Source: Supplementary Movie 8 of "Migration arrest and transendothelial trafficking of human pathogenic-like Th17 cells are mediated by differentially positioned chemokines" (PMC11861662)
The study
The authors sort subgroups of CD4+ T cells from the blood of healthy human donors by their surface chemokine receptors, perfuse them over cultured human endothelial cells in flow chambers, and test what individual receptors and their ligands do in T cell trafficking.

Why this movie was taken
It is the untreated control for a pertussis toxin experiment (the toxin blocks Gi/o proteins, which carry most chemokine receptor signals). The T cells are CCR6(high)CCR2+ and have had no toxin. The surface is a confluent monolayer of human umbilical vein endothelial cells (HUVECs) on fibronectin, activated with TNF-α for 18–20 h. Single panel, transmitted light (20x DIC objective), grey, no fluorescent marker. T cells enter in medium at 37 °C at a shear stress of 0.75 dyne/cm2 for 4 min, then 3 dyne/cm2 for 16 min. The flow direction is not stated. The printed clock (h:min:s) runs from 0 to about 20 min; the file has 99 frames, so roughly 12 s apart. Scale bar 50 µm.

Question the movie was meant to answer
How do untreated T cells of this subgroup behave on the activated endothelial layer under flow, as a baseline for comparison with toxin-treated cells?

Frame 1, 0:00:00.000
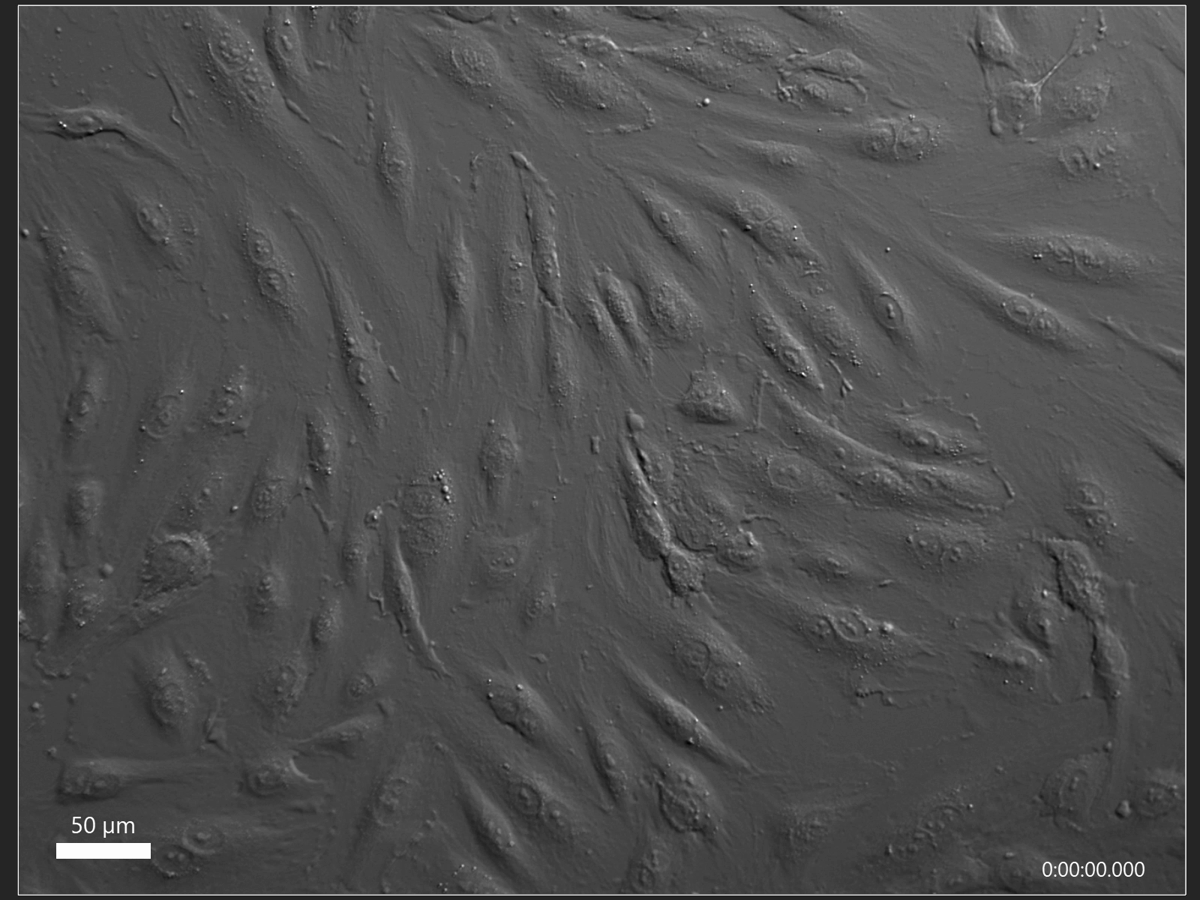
The system is an inflamed vessel wall reduced to two partners: a HUVEC monolayer and the CCR6(high)CCR2+ CD4+ T cells about to be perfused over it. From other work, TNF-α makes endothelial cells display E-selectin, VCAM-1 and ICAM-1 and produce chemokines, including the CCR2 ligand CCL2. Selectins and VCAM-1 slow T cells into rolling. Chemokine receptors signalling through Gi then activate integrins such as LFA-1 and VLA-4, so the cells arrest, flatten, crawl and may cross. Without pertussis toxin that signalling is intact here, so this run shows how far the cells get along the sequence. The step from 0.75 to 3 dyne/cm2 will test how firmly they hold.

At clock zero the endothelium appears to be on its own. I see no clear population of attached T cells; most small beads are well under lymphocyte size and are probably endothelial vesicles or debris, though a few larger round bodies cannot be identified from one frame. The HUVECs are well spread and many are elongated, with nuclei and nucleoli visible and locally aligned neighbours, as expected after long TNF-α exposure. A few are narrow and ridged, probably retracted or dying. Most cell borders are too thin to resolve, so junction integrity, and the adhesion molecules themselves, cannot be judged here.

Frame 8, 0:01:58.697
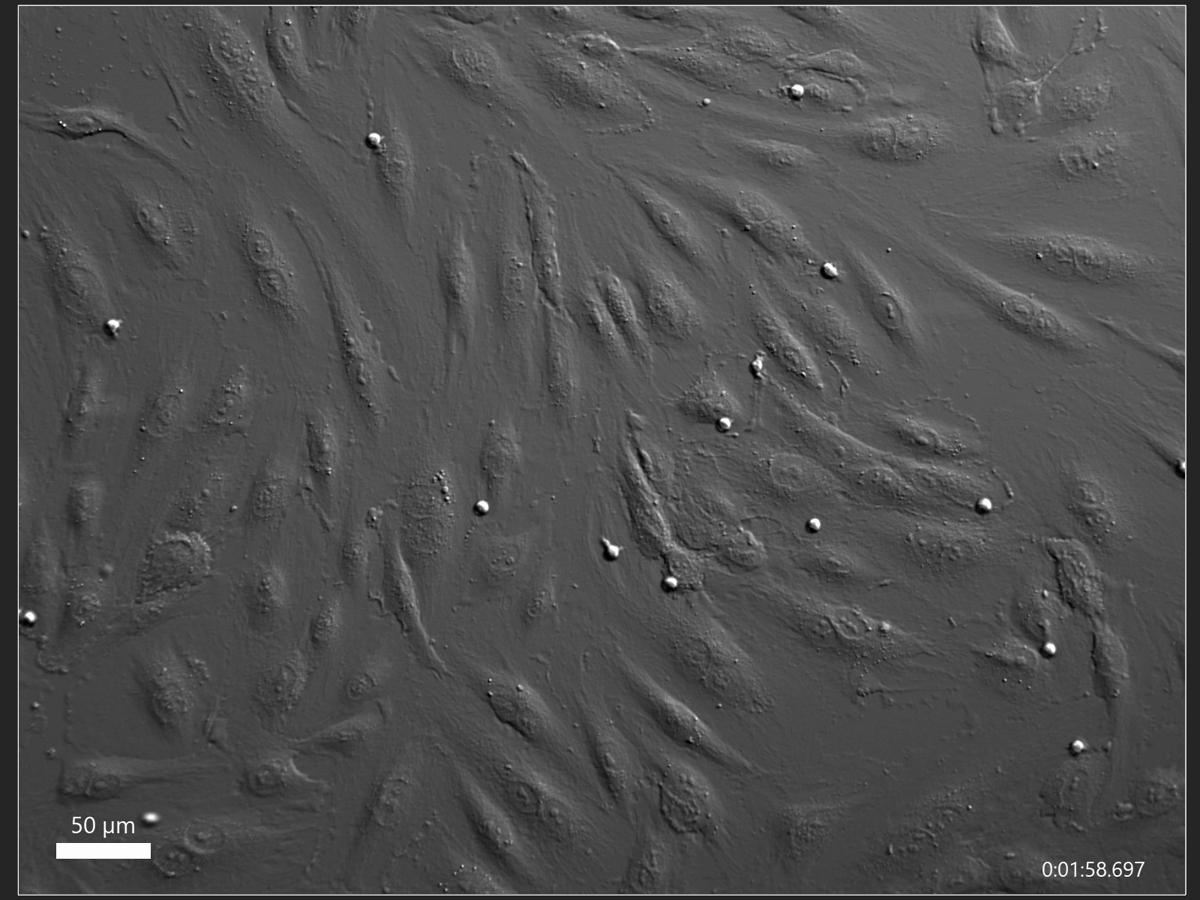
The untreated T cells have entered and are being captured by the inflamed endothelium, passing quickly from tethering to arrest at 0.75 dyne/cm2. Cells first pass as motion streaks around 0:34. Four are on the layer by 1:08, and about fifteen are in view now.

Capture is selective. Several cells present in one frame are gone or replaced in the next, so they rolled on or detached, while at least four cells have held for 34–50 s. One cell slid roughly 20 µm along the streak axis, probably downstream, before stopping beside an endothelial edge. The short-lived contacts probably rest on E-selectin and VCAM-1; the stable ones suggest that endothelial chemokines have switched integrins to high affinity through Gi, though only the toxin comparison can test that.

Some arrested cells are already angular or extend short projections, an early sign of polarisation, but most remain round and strongly refractile. No crossing is evident, and the HUVECs look unchanged.

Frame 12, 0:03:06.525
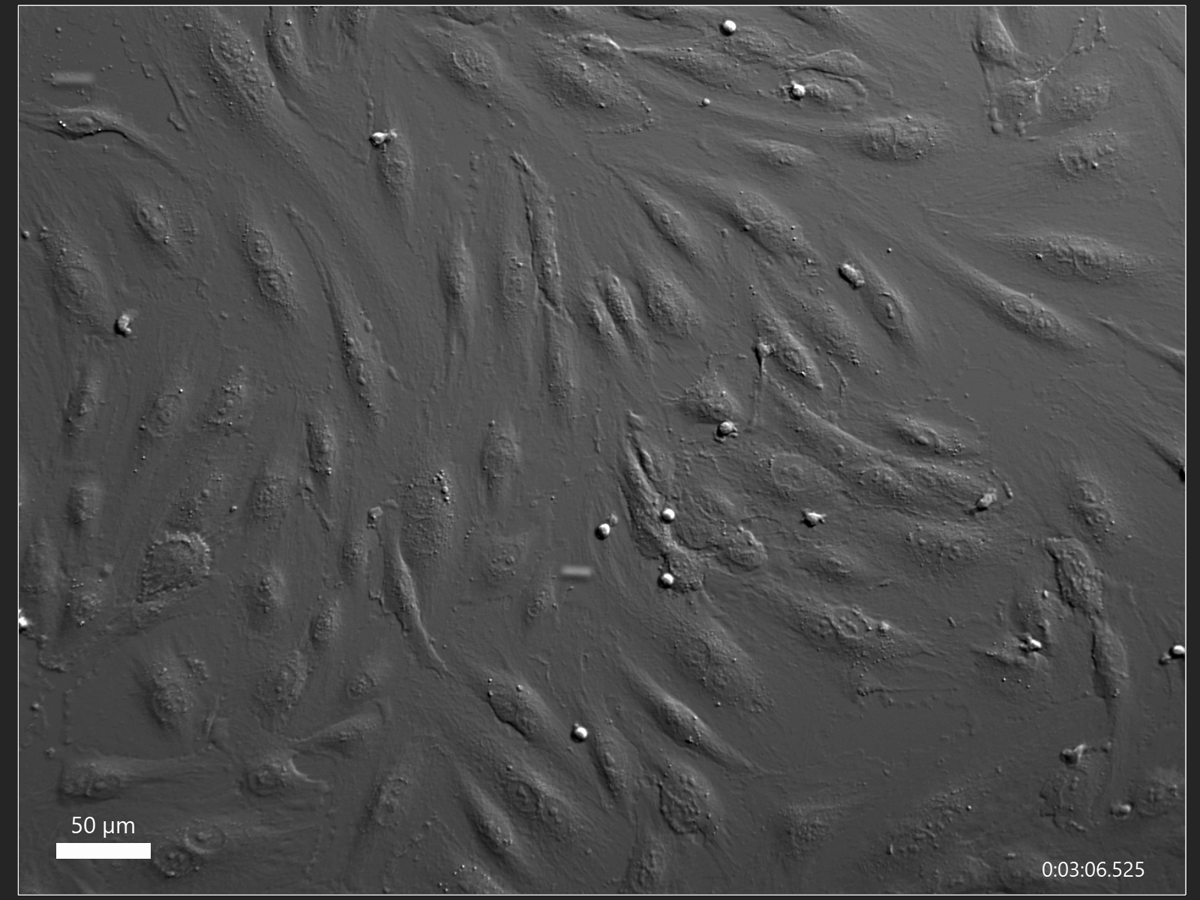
The T cells captured earlier are now moving from arrest to spreading and crawling, still at 0.75 dyne/cm2. Of the cells already attached, most have held for the full 68 s, and many have changed from round and refractile to angular, with short lamellae or a small tail. Three have crawled roughly 10–12 µm, about 10 µm/min, in differing directions, including across and against one another along the streak axis. That argues for active, actin-driven motility rather than drag by flow. Chemokine signalling through Gi, with LFA-1 gripping ICAM-1, is the probable driver.

The cells are not in step: one beside a ridged endothelial cell stays round, and another held round for about 50 s before leaving its site, so arrest can still fail. New cells arrive, so the attached number rises only slightly.

One probable T cell at an endothelial edge lost its refractility within about 35 s and became thin and branched. It may be starting to cross, but flattening on top would look similar.

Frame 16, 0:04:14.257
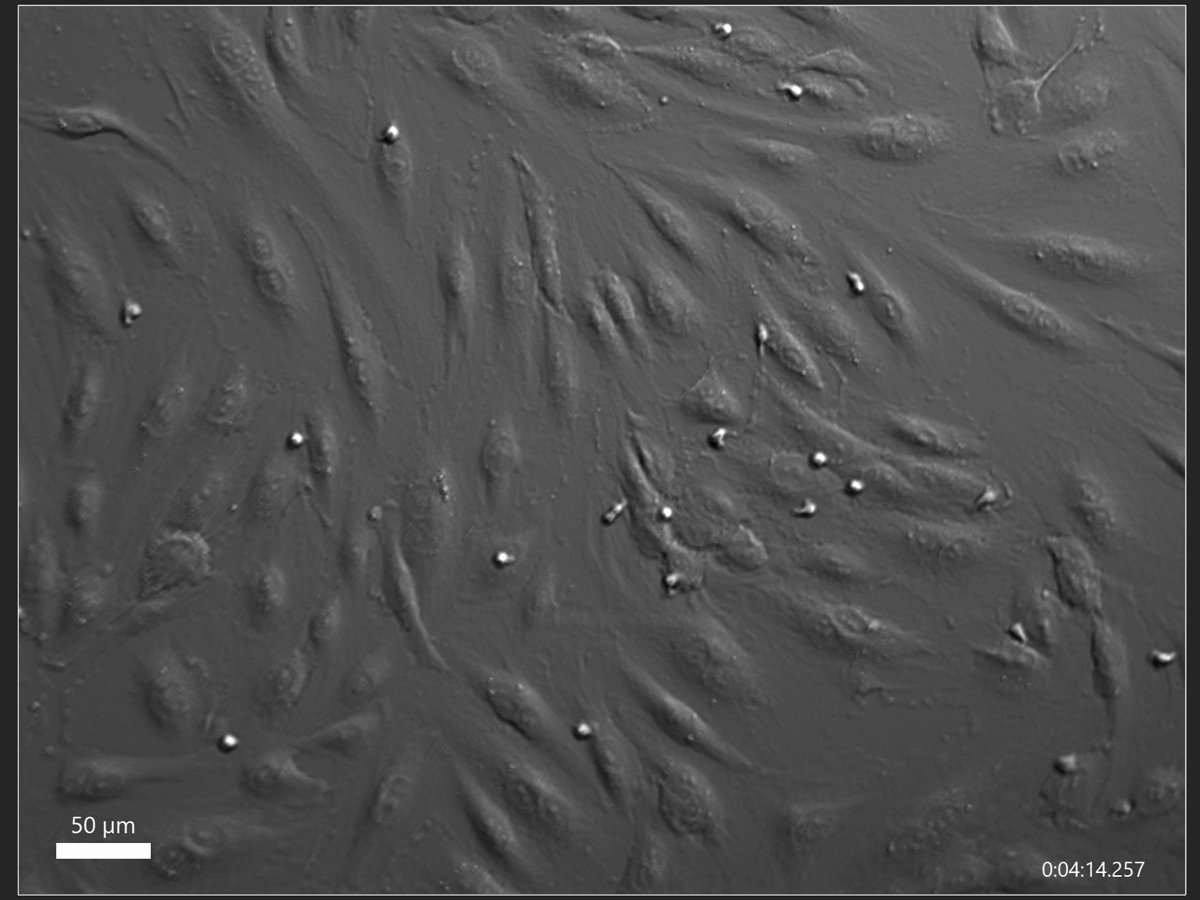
The inflamed endothelium keeps capturing T cells while those already arrested polarise. About 16 of the roughly 17 attached at 3:06 are still here, mostly within about 10 µm of their earlier sites, and five newcomers bring the total to just over 20. The newcomers are still round. At least one crept several micrometres after landing, and another either rolled about 45 µm in 17 s or was replaced.

Arrest and shape change are separable steps. A round cell left of the ridged endothelial cell became rod-like within about 35 s and moved roughly 10 µm, while the one on that cell's edge has stayed round throughout. Its lower neighbour looks irregular only now, and slightly softer focus makes thinning hard to read. Another cell trails a long, thin tail, probably a uropod still stuck behind it.

The shear step is due about now, but its exact time on this clock is uncertain. No mass detachment is visible, consistent with, but not yet proof of, firm integrin adhesion. I see no definite crossing.

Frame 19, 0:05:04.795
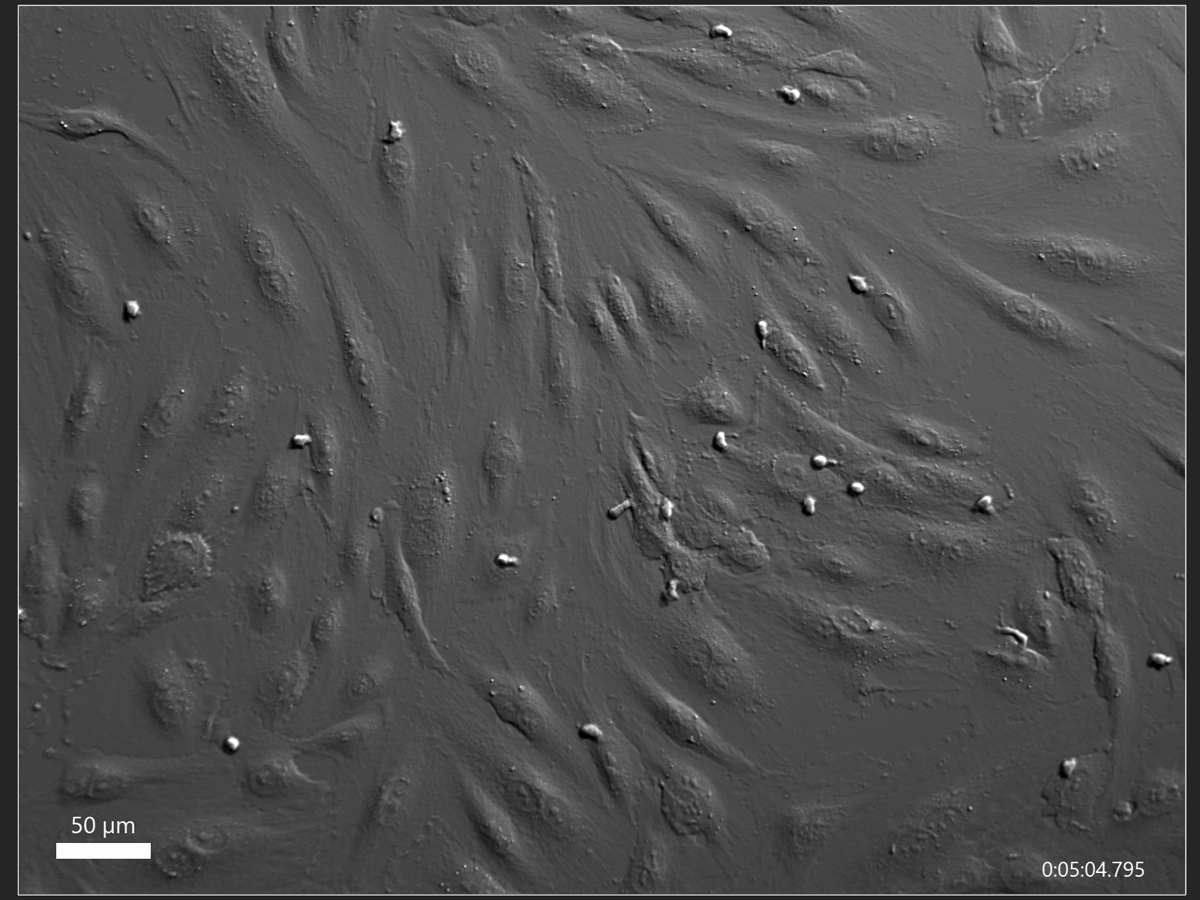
The attached T cells are now holding firmly and remodelling their shape in place, while capture of new cells has paused. All 21 or so cells present at 4:14 are still attached 50 s later, within roughly 5 µm of their sites, and I see no newcomers, after five in the previous interval. That fits the step to 3 dyne/cm2: faster flow leaves fewer chances to tether, while integrin bonds already formed hold. A dwindling supply of T cells would look the same.

Polarisation is spreading to late arrivals. The two round cells beside endothelial nuclei each put out a short process within about 35 s, and the cell on the ridged endothelial edge finally elongates. Another draws out into a thin, branched form. The change is reversible, as one spread cell and one lobed cell became more compact, so actin is probably probing the surface rather than committing to a route. One or two cells remain round. Sharper focus exaggerates fine processes, and no crossing is evident.

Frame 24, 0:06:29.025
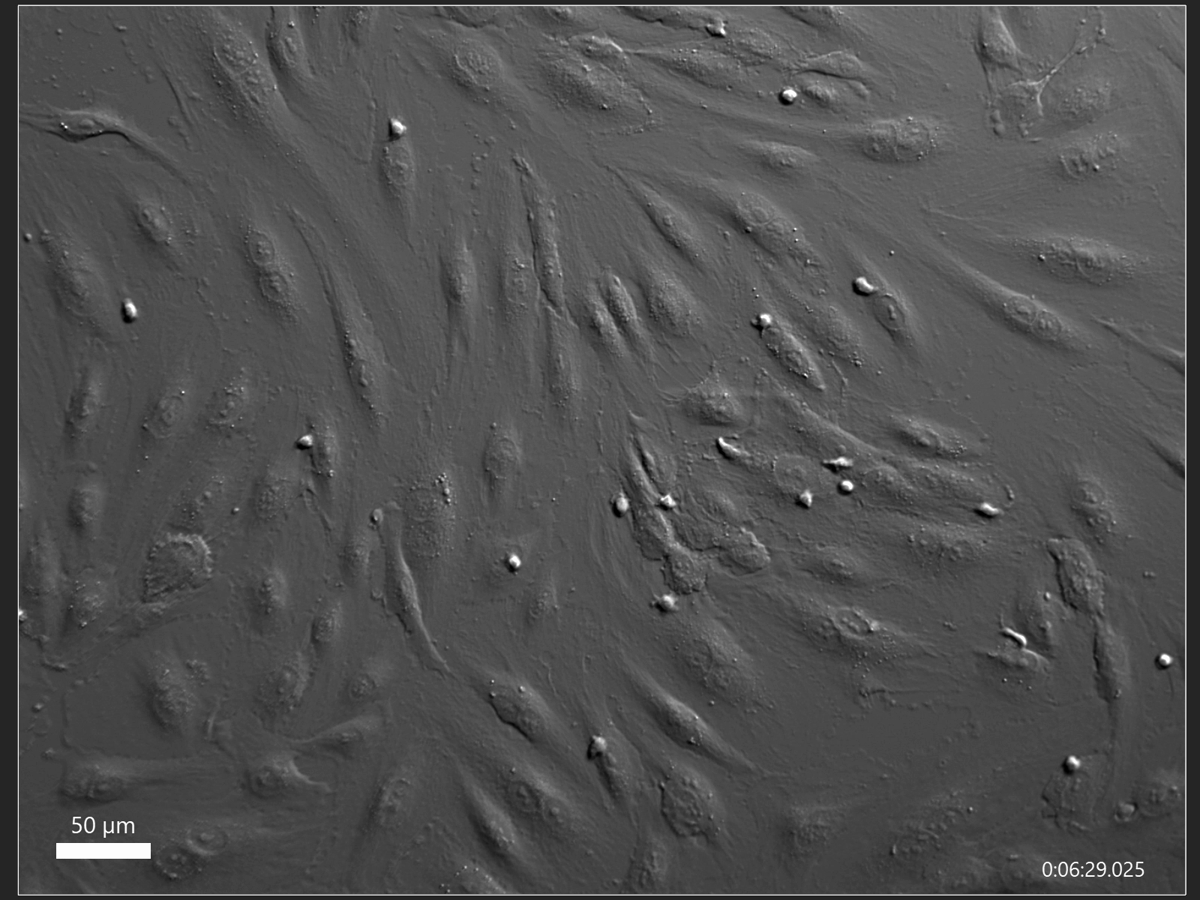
The attached T cells keep gripping and reshaping as the flow speeds up, with one loss. A cell passing overhead at 6:29 leaves a streak of about 74 µm, against roughly 24–38 µm for streaks before 4:14, which fits the step to 3 dyne/cm2. About 20 of 21 are still here after 84 s, nearly all within 10 µm of their sites, and I see no newcomers. The missing cell, near the lower-left endothelial cells, was round and refractile at 5:21 and gone by 5:38. That abruptness favours detachment over crossing: probably its integrin bonds never matured.

The strongest change is a cell on the central endothelium. It extended a process, drew its body into a rod by 5:55, then became thin and branched by 6:12, advancing roughly 9 µm. Its reduced refractility means close flattening or early crossing; this view cannot separate them. A neighbour stretched into a crescent, and one at the top edge also dimmed.

Others reversed: two rod-shaped cells, including the one left of the ridged endothelial cell, rounded up by 5:55 yet held. Polarity is therefore still unstable, and adhesion does not require an elongated shape.

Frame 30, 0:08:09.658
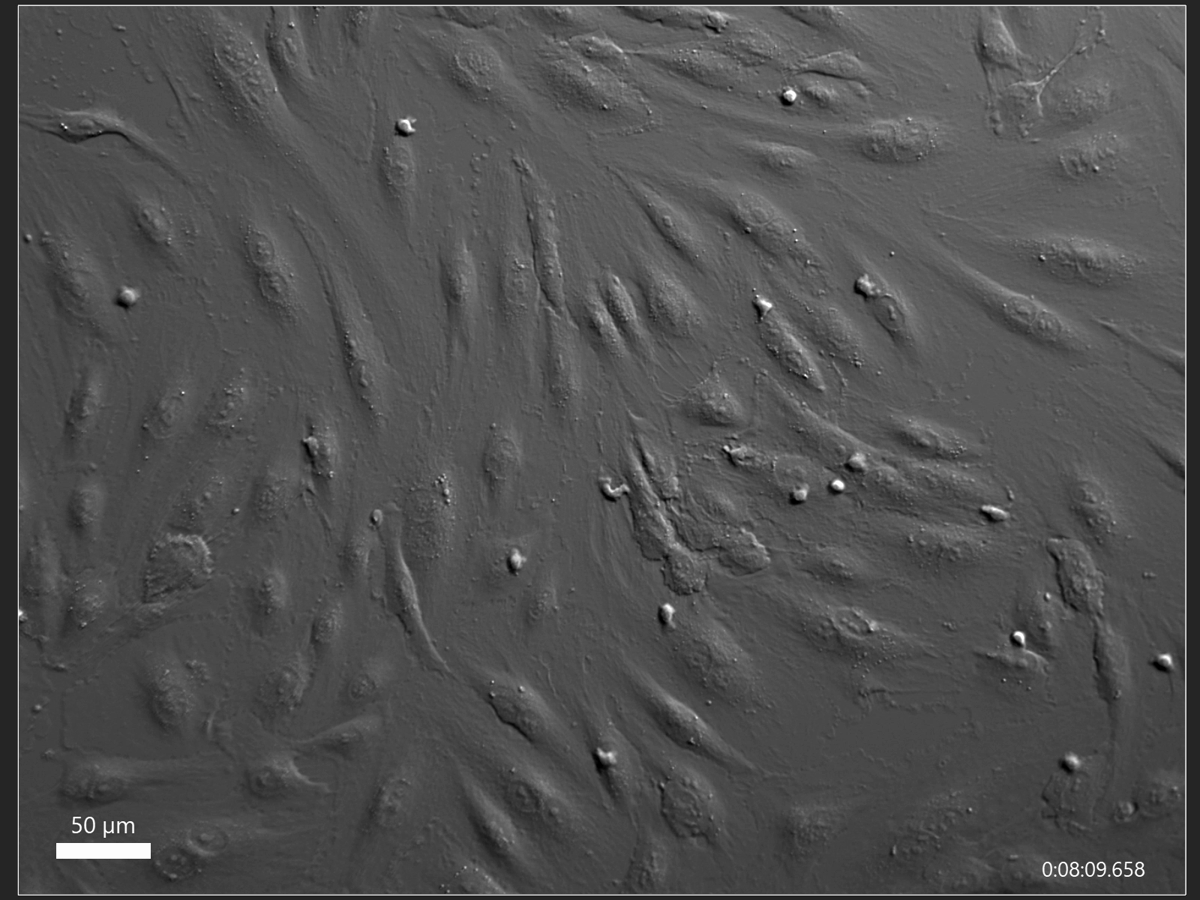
One untreated T cell now probably crosses the endothelium. It sits on the edge of the ridged endothelial cell: its refractile body shrinks in place from about 7:02, is a small bright dot by 7:19–7:36, and is gone by 7:53. As the dot shrinks, a low, rounded body grows directly beside it, faint at 7:02 and roughly 10 µm across by 8:09. A bright upper part emptying into a low part over about a minute is what diapedesis predicts: the leading edge passes through the layer and the body follows. Detachment would leave nothing behind. Depth is inferred from the lost refractility, so this is probable rather than proven.

Two others may be following. The crescent cell on the central endothelium loses its bright outline and becomes thin and branched, and the cell beside a nucleus left of centre flattens into a low, ragged form by about 7:36. Both may be partly under the endothelium or just spread on top.

The other attached cells hold on, with no newcomers. The cell left of the ridged one threw out several prongs, then hooked toward its border, probably probing for an exit. The rod-shaped cell near the right rounded up again, so polarisation remains reversible.

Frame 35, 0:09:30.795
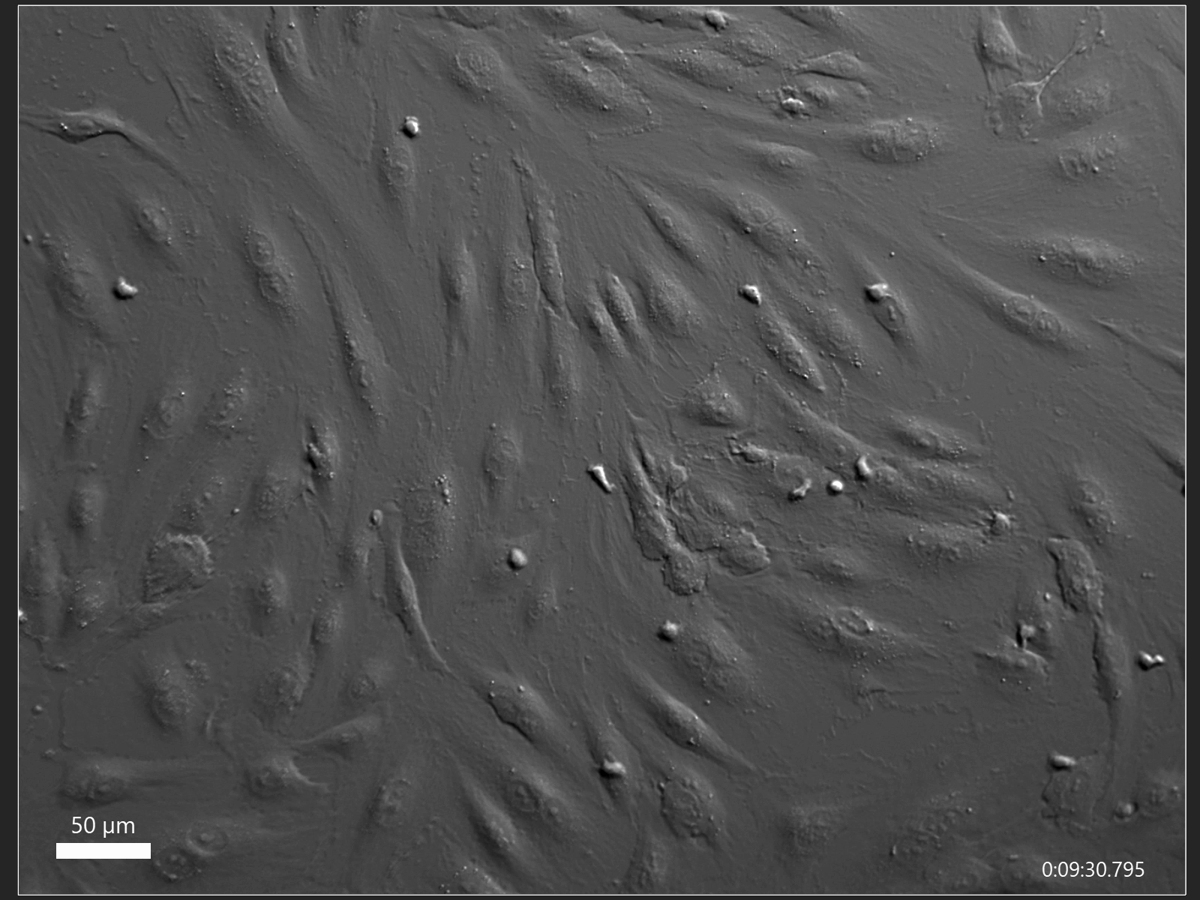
The T cell that entered the layer at the ridged endothelial cell is now probably spreading beneath it. Its low, smooth-edged body becomes distinct from about 8:26 and moves roughly 7 µm from the entry site by 9:31, with no refractile cap left above. In other endothelium, T cells flatten and crawl more slowly once underneath (PMC5810271), which fits.

The remaining attached cells grip firmly under flow, mostly within 10 µm of their sites, and none have joined. Three round or rod-shaped cells lose their compact form at different moments. The rod near the right edge has become star-shaped by 8:58, with short processes radiating from a small bright body. The round cell beside the lower-right endothelial cell thins into a process at about the same time, and the one near the top opens into a low, granular dome with a narrowing bright cap. Actin-driven protrusions may be probing for a junction, or the leading edge may already be beneath the endothelium.

The hooked cell uncurled into a rod and moved about 9 µm away from the ridged endothelial cell, so its suspected search for an exit there failed. One central cell stays round throughout, while another rounded up again, so adhesion still outlasts polarity.

